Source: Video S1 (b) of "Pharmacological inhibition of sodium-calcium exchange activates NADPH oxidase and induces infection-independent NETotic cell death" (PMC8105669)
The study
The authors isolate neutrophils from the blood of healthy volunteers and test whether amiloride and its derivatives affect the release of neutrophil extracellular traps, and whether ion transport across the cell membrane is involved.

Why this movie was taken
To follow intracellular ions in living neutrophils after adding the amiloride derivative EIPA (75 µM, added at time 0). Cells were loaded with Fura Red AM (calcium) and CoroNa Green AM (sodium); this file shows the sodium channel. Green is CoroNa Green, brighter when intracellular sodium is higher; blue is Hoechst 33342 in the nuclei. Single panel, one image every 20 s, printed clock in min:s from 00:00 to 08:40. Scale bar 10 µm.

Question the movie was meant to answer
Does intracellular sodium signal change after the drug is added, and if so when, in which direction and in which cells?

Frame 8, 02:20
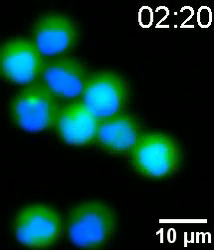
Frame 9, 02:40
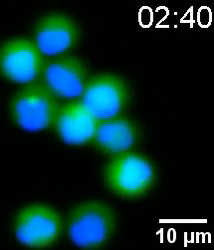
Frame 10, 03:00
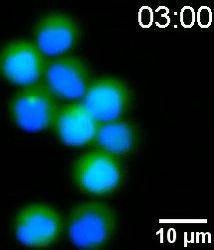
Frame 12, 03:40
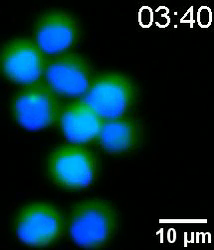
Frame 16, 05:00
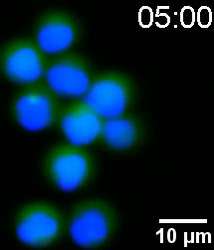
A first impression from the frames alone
Nuclei broaden and lose lobe detail in step with the CoroNa fall, with no visible gain in cell diameter. Seen: Hoechst outlines widen from 02:20-02:40, smooth out, and slow to a near plateau by 07:40. The elongated nucleus becomes a plump oval, the notched ones become rounder or polygonal, and no DNA leaves a cell. From earlier notes: vehicle-treated nuclei grow only about a tenth, while MIA-treated nuclei behave like these. Inference: the nucleus may swell at the expense of cytoplasm, or chromatin may loosen within minutes, far sooner than the roughly hour-long start reported after PMA. An optical alternative is that amiloride-type compounds can fluoresce in the blue and amiloride is reported to bind DNA, so drug signal or enhanced Hoechst uptake could widen a saturated outline.

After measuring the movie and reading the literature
Drug widens neutrophil nuclei within three minutes
Two to three minutes after an amiloride-type drug is added, the stained outlines of most neutrophil nuclei in this movie (7 of 9 that could be followed) widen by roughly half while the cells hardly change in width, but the dye channel is overexposed, so the film cannot show how much is true nuclear growth and how much is brighter staining.

The question is whether EIPA enlarges neutrophil nuclei within minutes. The decisive tests, an unsaturated z-stack, a nuclear-envelope marker and drug without Hoechst, cannot be made from these clipped videos, so the cause stays open.

What is seen: nothing happens to the Hoechst outlines for two minutes. Between 02:20 and 02:40 they start to widen, from a median of about 655 px to 743, then 981 at 08:00. Of ten nuclei, nine could be followed: seven widened clearly, one weakly, and the dim, unsaturated one did not. All six nuclei separable at threshold 200 began at frame 8 or 9. Four measured cells gained only 6-11% in CoroNa area. Lobe loss is weak: one notched nucleus clearly smoothed, and average solidity rose slightly, as it also did a little in vehicle.

'In step with the CoroNa fall' holds for the onset only. In pooled signals the nuclear change leads (48% against 26% complete at 03:00), though clipping may exaggerate this.

In the one independent drug movie, MIA, four of five followed nuclei nearly doubled; a compact, CoroNa-poor one grew by about a fifth to a quarter. Vehicle shows no step; five measured nuclei grew 4-13%, although three others drifted up 17-33% by single-frame comparison. Ionomycin is too short to decide. There is one field per condition.

True expansion is favoured because no single linear brightness gain fits the areas at all levels, the edge fall-off does not change, equally saturated vehicle nuclei keep their notches, and late MIA nuclei exceed them. Brightening is favoured because total blue rises at least 1.5-fold despite clipping, contours move out almost equally on both axes at threshold 200, the unsaturated nucleus did not clearly widen, and late EIPA nuclei are barely larger than vehicle nuclei that started brighter. Drug glow spread through the cytoplasm is unlikely, since cytoplasm and medium stay dark; drug bound to DNA is not excluded. I put expansion plus brightening at about 50% and mainly brightening at about 35%.

The paper's passages and legends do not mention nuclear size, but Fig. 3b shows the larger nuclei. The nearest paper opened reports chromatin filling intact neutrophils from 56 min after PMA; another finds nuclei still segmented at 30 min with PMA or an ionophore. Only the speed and these two drugs would be new.

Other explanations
1. Mostly brighter Hoechst (more uptake, less efflux, easier access to DNA) in a saturated channel: about 35%. For: points a-e under the best explanation; dimmer nuclei climb to clipping (median 190 to 248). Against: no single linear gain fits; a 3-5 px shift would need roughly 4-8x on the early edge profile (inference); unchanged edge. A nonlinear display or a black-level cut cannot be excluded.
2. Drug's own blue fluorescence: about 7%. For: two related compounds, arrival timing. Against: cytoplasm and medium stay dark; the dim nucleus rises only about 166 to 194. DNA-bound drug signal is not excluded; no Hoechst-free movie exists.
3. Refocus, flattening or rotation of nuclei: about 8%. For: single optical plane, moving cells, no height data. Against: steady cell width, unchanged edges, onset at the same frame in both drug movies, no step in vehicle.
4. Light damage or bleaching: disfavoured, since the vehicle movie has the same interval and no step.

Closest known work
NEAREST OPENED: PMC6138659 (opened; Neubert 2018). Chromatin expands inside the intact neutrophil until it meets the membrane, lobes merge; with PMA it starts at 56 min and peaks at 82 min; LPS and calcium ionophore give other onset times. Same: widening within the cell. Differs: drug, and onset within about 2-3 min of adding it; lamin rupture was shown there and not tested here; expansion there was self-similar, here nearly equal on both axes at threshold 200.
PMC10418979 (opened): PMA and A23187; no nuclear swelling at 30 s, segmented at 30 min, lobes fused by 60 min. Much later.
PMC8869814 (opened): hexamethylene amiloride in cancer cells; passages returned say nothing on fast nuclear widening.
PMC6817590 (abstract opening only): calcium, PAD4 and calpain in nuclear decondensation.
PMC7118118 (search opening only): EIPA-type drugs in cancer spheroids over days.
PMC7132277 could not be opened.
LEFT AS NEW: only the speed and the trigger (EIPA, MIA), if the widening is real.

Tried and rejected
Uniform linear gain. General blur (after a check failed). Drug signal filling the cytoplasm. Bleed from green (mmc1 has no green and shows the same widening). Discarded: merged traces (elongated nucleus at threshold 127; one MIA nucleus at 127 late; compact MIA nucleus at 127 late) and whole-field ionomycin areas, because cells enter. Corrected from my first draft: the compact MIA nucleus did not 'barely change' (x1.26 at threshold 200); lobe loss is clear in one nucleus only; some vehicle nuclei drift up. The top nucleus shrank at 08:40 (788 to 417 px) as its green was lost, which looks like rupture, outside the stated interval.

